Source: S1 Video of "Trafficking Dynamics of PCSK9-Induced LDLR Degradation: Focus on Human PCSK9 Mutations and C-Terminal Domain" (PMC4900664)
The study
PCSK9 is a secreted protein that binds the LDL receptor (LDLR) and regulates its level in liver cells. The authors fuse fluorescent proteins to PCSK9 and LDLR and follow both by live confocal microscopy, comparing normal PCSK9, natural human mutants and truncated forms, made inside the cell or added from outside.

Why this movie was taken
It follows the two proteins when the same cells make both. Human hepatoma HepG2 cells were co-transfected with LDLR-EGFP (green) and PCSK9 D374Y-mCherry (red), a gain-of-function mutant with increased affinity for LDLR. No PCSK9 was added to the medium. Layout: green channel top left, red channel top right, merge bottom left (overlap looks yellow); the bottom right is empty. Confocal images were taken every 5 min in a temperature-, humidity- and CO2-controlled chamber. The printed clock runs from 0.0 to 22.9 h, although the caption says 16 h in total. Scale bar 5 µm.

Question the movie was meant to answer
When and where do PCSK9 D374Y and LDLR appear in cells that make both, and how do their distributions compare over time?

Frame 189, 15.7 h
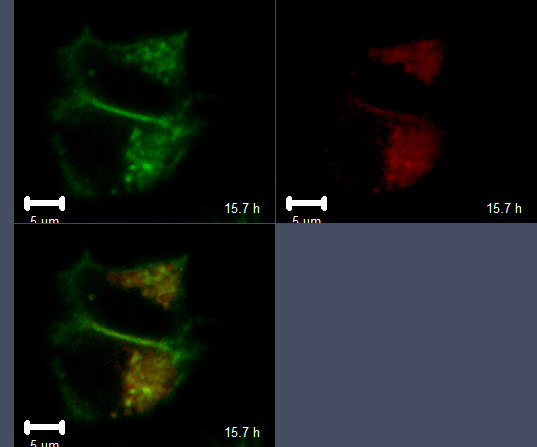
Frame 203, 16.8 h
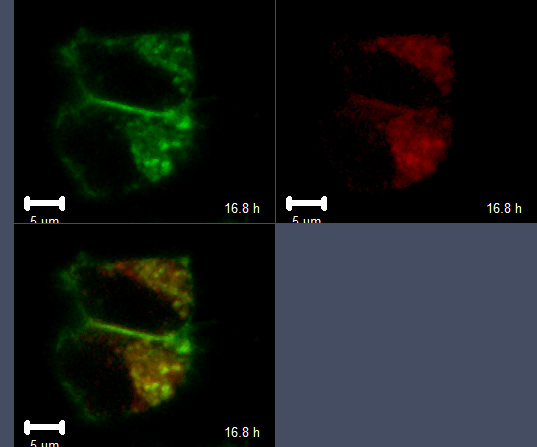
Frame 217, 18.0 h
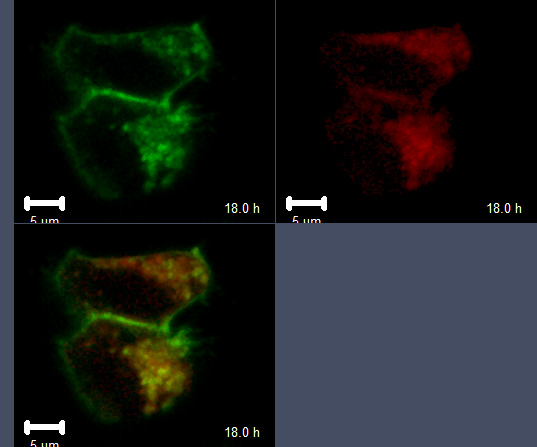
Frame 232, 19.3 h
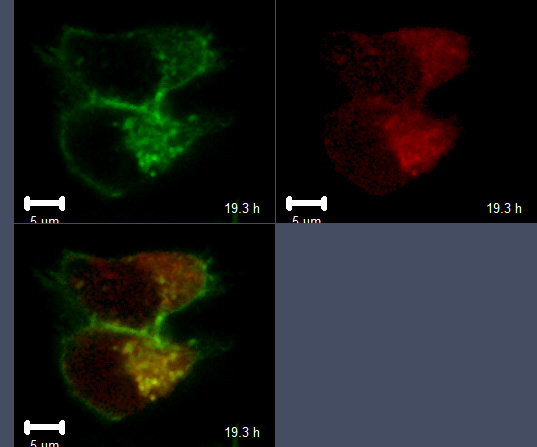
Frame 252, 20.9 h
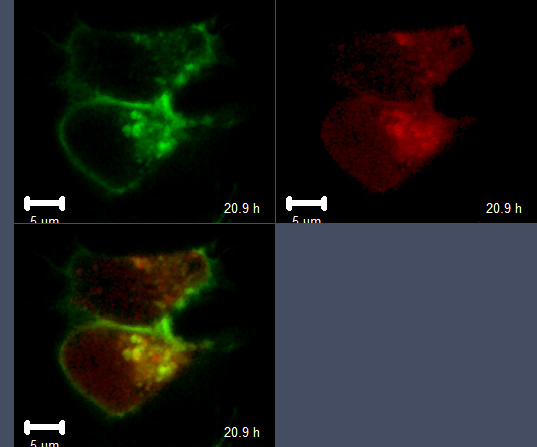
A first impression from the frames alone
Two touching co-expressing cells take opposite courses: one loses internal LDLR but keeps PCSK9 and surface LDLR, the other keeps a full shared compartment. Seen: from about 17 h LDLR-EGFP in the upper cell's cluster falls to about a third of its 15.4-16 h level (notes). mCherry falls much less, and LDLR at that cell's free edge is roughly steady. The lower cell's shared bodies stay bright to 22.9 h, so field-wide bleaching is unlikely. Known from other work: PCSK9 directs LDLR to lysosomes, where EGFP is quenched by acid and mCherry survives. Inference: the internal LDLR pool may be emptied selectively while a separate surface pool is spared, and the switch may occur cell by cell, perhaps set by the PCSK9:LDLR ratio or by lysosomal capacity. Falling synthesis, export to the surface, or shape and focus changes could also contribute.

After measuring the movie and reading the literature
One cell loses internal LDL receptor, neighbour gains
In one pair of touching liver-tumour cells making both proteins, internal LDL receptor in one cell fades to under half while its bright PCSK9 spots persist and the neighbour keeps gaining both, but the same spot fading occurs with a degradation-defective PCSK9, so its cause is untested.

No test of cause exists in these movies, and the one negative control came out against a PCSK9-driven cause. What follows is one pair of cells in one plane.

Two touching HepG2 cells make LDLR-EGFP and PCSK9 D374Y-mCherry. Up to about 16 h both build a perinuclear compartment holding the two proteins; then they part. In the upper cell, LDLR-EGFP in the cluster falls from 57.8 to 24.9 (43%), while mCherry rises from 59 to 73 and then drops to 49. In the lower cell both climb, green 74 to 104 and red 82 to 135, which excludes field-wide bleaching. The strongest evidence is local: at the upper cell's red spots, green contrast falls from 18.7 to 5.8 while red contrast stays at 26-29. At the lower cell's red spots green slips only from 31 to 24. Shared bodies thus become red-rich in one cell, more than plain focus loss would give, though volume and focus cannot be checked without a stack.

Part of the first reading fails. The upper cell's surface is not spared: its free edge falls to 65%. Nor is there a demonstrable delay between interior and edge, since the fitted break times overlap widely.

The likeliest account, an inference, is ordinary turnover in a cell whose supply has levelled off, with LDLR-EGFP leaving or being degraded faster than the sturdier mCherry. mCherry persists in lysosomes and can be cut from its partner, so red need not mean intact PCSK9. EGFP lies on the LDLR cytosolic tail, so acid quenching would need inward budding first.

The other movies give a mixed count. Green is lost at red spots in 2 of 4 further cells: S2 upper, where red falls as well, and S4, whose truncated PCSK9 is called degradation-defective. It is not lost in S3 (wild type) or S2 lower. Opposite fates in neighbours recur in 1 of 3 movies, S2. In S1 the losing cell had less PCSK9 and a similar starting ratio, but one pair cannot settle what sets the outcome.

The nearest published result is the paper's own: two cell populations under added D374Y (Fig 4B), and LDLR-EGFP loss on co-expression (Fig 1D). For this movie Fig 4A stops at 16 h, before most of the divergence, and the text's near-absent surface signal conflicts with its own panel. What is left as new is small: an unreported later divergence in one co-expressing pair. Z-stacks, a lysosome marker, bafilomycin and LDLR-EGFP without binding-competent PCSK9 would decide the cause.

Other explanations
Not exclusive; figures do not sum to 100%.
1. Degradation caused by PCSK9 D374Y and set by the PCSK9:LDLR ratio, about 20%. For: known action; Fig 1D blot. Against: S4 dCTD cell loses green at spots too (about 30-35 to 12.7, red kept); the losing S1 cell has less PCSK9-mC (59 v 82) and a similar starting ratio (0.99 v 0.91). One pair cannot exclude a ratio effect.
2. Export to the surface, about 15% as main cause. For: right edge 46 to 67 while the cluster falls. Against: it returns to 51 and all edges together fall to 65%.
3. Acid quenching, about 15%. EGFP is on the LDLR C-terminus, the cytosolic side by established topology, so it would first need inward budding. Untested.
4. Focus, flattening or spreading, about 15% as main cause. For: cluster area 1560 to 2780 px. Against: area returns to about 1840 when green is lowest; red spot contrast steady.
5. Declining expression or health of the upper cell, about 30% as a contributor: both channels fall late. Untested.
6. Field-wide bleaching, under 5%: the lower cell brightens.

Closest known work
NEAREST: PMC4900664 (source, opened). Same constructs; reports two neighbouring cells with opposite LDLR outcomes for ADDED D374Y, and LDLR-EGFP loss on co-expression. Left as new: only that one co-expressing pair diverges after 16 h, with green lost at red spots.
PMC1820596 (opened): D374Y medium acts through an intracellular acidic compartment in HepG2; bulk.
PMC3886665 (opened): D374Y in lysosomes and recycling compartments; effect differs by cell type, not between neighbours.
PMC3931630 (opened): mCherry persists in lysosomes and can be cut from its fusion; a tag result.
PMC4408062 (opened): suggests relative PCSK9, LDLR and LDL levels set degradation; a hypothesis.
PMC3624461 (opened): APLP2 and lysosomal delivery of PCSK9; no dual live imaging in the passages read.
PMC11864615 (listing only): lysosomal delivery reporters using tag stability.

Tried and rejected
Steady free edge: rejected (to 65%). A 3 h surface lag and an abrupt switch, in my first draft: withdrawn, since break ranges overlap. WT movie as a spot-level repeat, in my first draft: withdrawn (8.8 to 14.3). Field-wide bleaching: rejected. Spreading as sole cause: disfavoured. PCSK9 dose as predictor: not supported in one pair. Interior sums dropped. First script failed on an import, rerun.

